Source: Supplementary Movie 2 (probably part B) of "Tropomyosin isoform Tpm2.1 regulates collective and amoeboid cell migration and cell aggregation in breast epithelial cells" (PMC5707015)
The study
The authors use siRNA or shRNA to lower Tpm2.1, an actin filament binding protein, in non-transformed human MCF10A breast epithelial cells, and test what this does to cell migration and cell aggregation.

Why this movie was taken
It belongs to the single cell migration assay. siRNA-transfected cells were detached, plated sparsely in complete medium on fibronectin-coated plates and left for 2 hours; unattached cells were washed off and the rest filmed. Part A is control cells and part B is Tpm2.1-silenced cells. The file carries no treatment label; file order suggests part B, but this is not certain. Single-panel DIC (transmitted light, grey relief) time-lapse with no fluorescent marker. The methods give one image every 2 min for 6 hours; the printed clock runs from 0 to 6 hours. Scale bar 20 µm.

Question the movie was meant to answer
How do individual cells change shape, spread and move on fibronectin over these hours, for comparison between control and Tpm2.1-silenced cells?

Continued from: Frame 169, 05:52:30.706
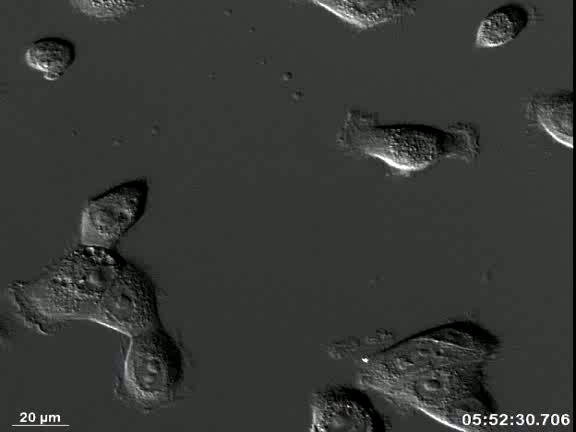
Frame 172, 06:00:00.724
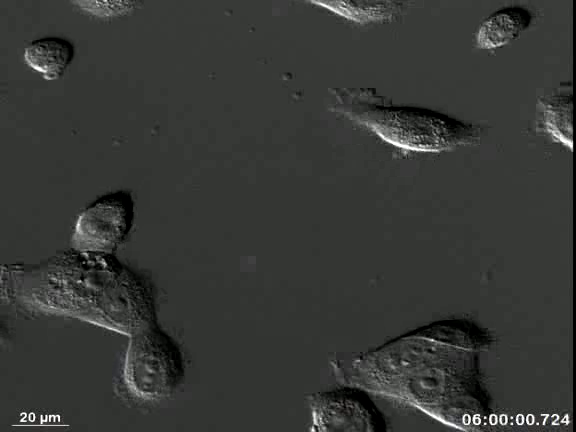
The freed compact cell begins to break its tug-of-war. Its right fan dwindles to a narrow taper by 6 h while the left fan persists and shifts upward, and the body follows by about 6 µm, mostly upward. The concave lower edge becomes a smooth arc. Traction has probably failed or actin assembly faded at the right end, favouring the upper-left front, although the cell still spans about 53 µm and its fine edge is lost to compression.

The lone cell continues retracting: its pointed rear draws in about 7 µm and rounds, while its nucleus moves only 2–3 µm and the contact holds. Contraction therefore now outpaces following. The vacuolated cell redirects its lamella slightly upward and out of view, but its vacuoles barely advance. At lower right, the left cell replaces its upper ruffling patch with a ragged protrusion to the left.

After six hours, polarity remains readily reversible and the compact upper-left cell has hardly moved. This movie alone cannot tie either behaviour to Tpm2.1 loss.

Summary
MCF10A cells move on fibronectin by balancing actin-driven protrusion, integrin adhesion and actomyosin contraction, none of which is labelled here. At the start of filming the cells ranged from compact, probably blebbing bodies to flat, spiky discs. During the first hour spreading proved reversible, and by about 1 h 12 min some cells migrated at roughly 0.7 µm/min while still round or oval. Front and rear then alternated: one cell stretched by 1 h 27 min, and its rear had followed by 1 h 42 min. From about 2 h 20 min cells clustered, and contacts held, shifted or broke. One long-compact cell at the bottom flattened only between about 2 h 30 min and 3 h 12 min. Rear release freed a right-margin cell at about 3 h 20 min and the vacuolated cell by about 3 h 40 min. The freed cell then curved at about 1.5–2 µm/min until opposing fronts stalled it, at about 4 h 30 min and again by 5 h 50 min. By 6 h a four-cell chain had persisted for an hour, while the upper-left cell stayed compact.

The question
The movie answers partly. It clearly shows how individual cells behave, and that they differ widely. Some go from near-round at 0 h to elongated or broad-fronted (2 h 47 min, 4 h 10 min, 6 h), but spreading and polarity repeatedly reverse. Fast movement often occurs in compact cells with a small fringe, as at 4 h 10 min, whereas the two-ended cell at 5 h 52 min hardly moves. Over 15-minute steps the freed cell averages 1.3 µm/min; the other cells that could be tracked alone average 0.4 or less. The compact upper-left cell ends about 8 µm from its start, of which about 3 µm is stage drift. The companion single-cell movie, probably the control, also contains a compact cell that hardly moves for 6 h and a compact cell with a roving fringe, at up to 0.7 µm/min. The paper's caption says silencing increases single-cell migration, and the difference runs that way, but one cell carries it. The Tpm2.1 effect cannot be judged here: neither file is labelled, few cells are followed, and neighbours confound later behaviour.

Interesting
1. The freed cell's front rotates counterclockwise round its edge in two loops (about 3 h 35 min to 5 h 42 min), separated by a two-ended stall and a reversal. This could mean a chiral bias in actin assembly; isolated Caco-2 cells do turn their nuclei in one direction, clockwise (PMC12387757). Confidence is high for the turning, low for chirality: only one cell does it, and the companion movie's most mobile cell turns first clockwise, then counterclockwise. Test: score turning direction in many isolated cells with Rac and actin reporters, with and without Tpm2.1.

2. Round internal bodies, perhaps vacuoles, are faintly visible in the lone cell while it blebs, stand out once it smooths at about 2 h 12 min, and are prominent in the vacuolated cell. They could reflect macropinocytosis or membrane recovered as the cell reshapes. Confidence is low; DIC cannot identify them. Test: fluorescent dextran uptake and endolysosomal markers.

3. The lone cell follows the vacuolated cell around 5 h 50 min, though other contacts broke. This could be cadherin-mediated guidance or pulling. Confidence is moderate for coupling, low for mechanism. Test: E-cadherin blockade, laser cutting of the contact and traction-force microscopy.

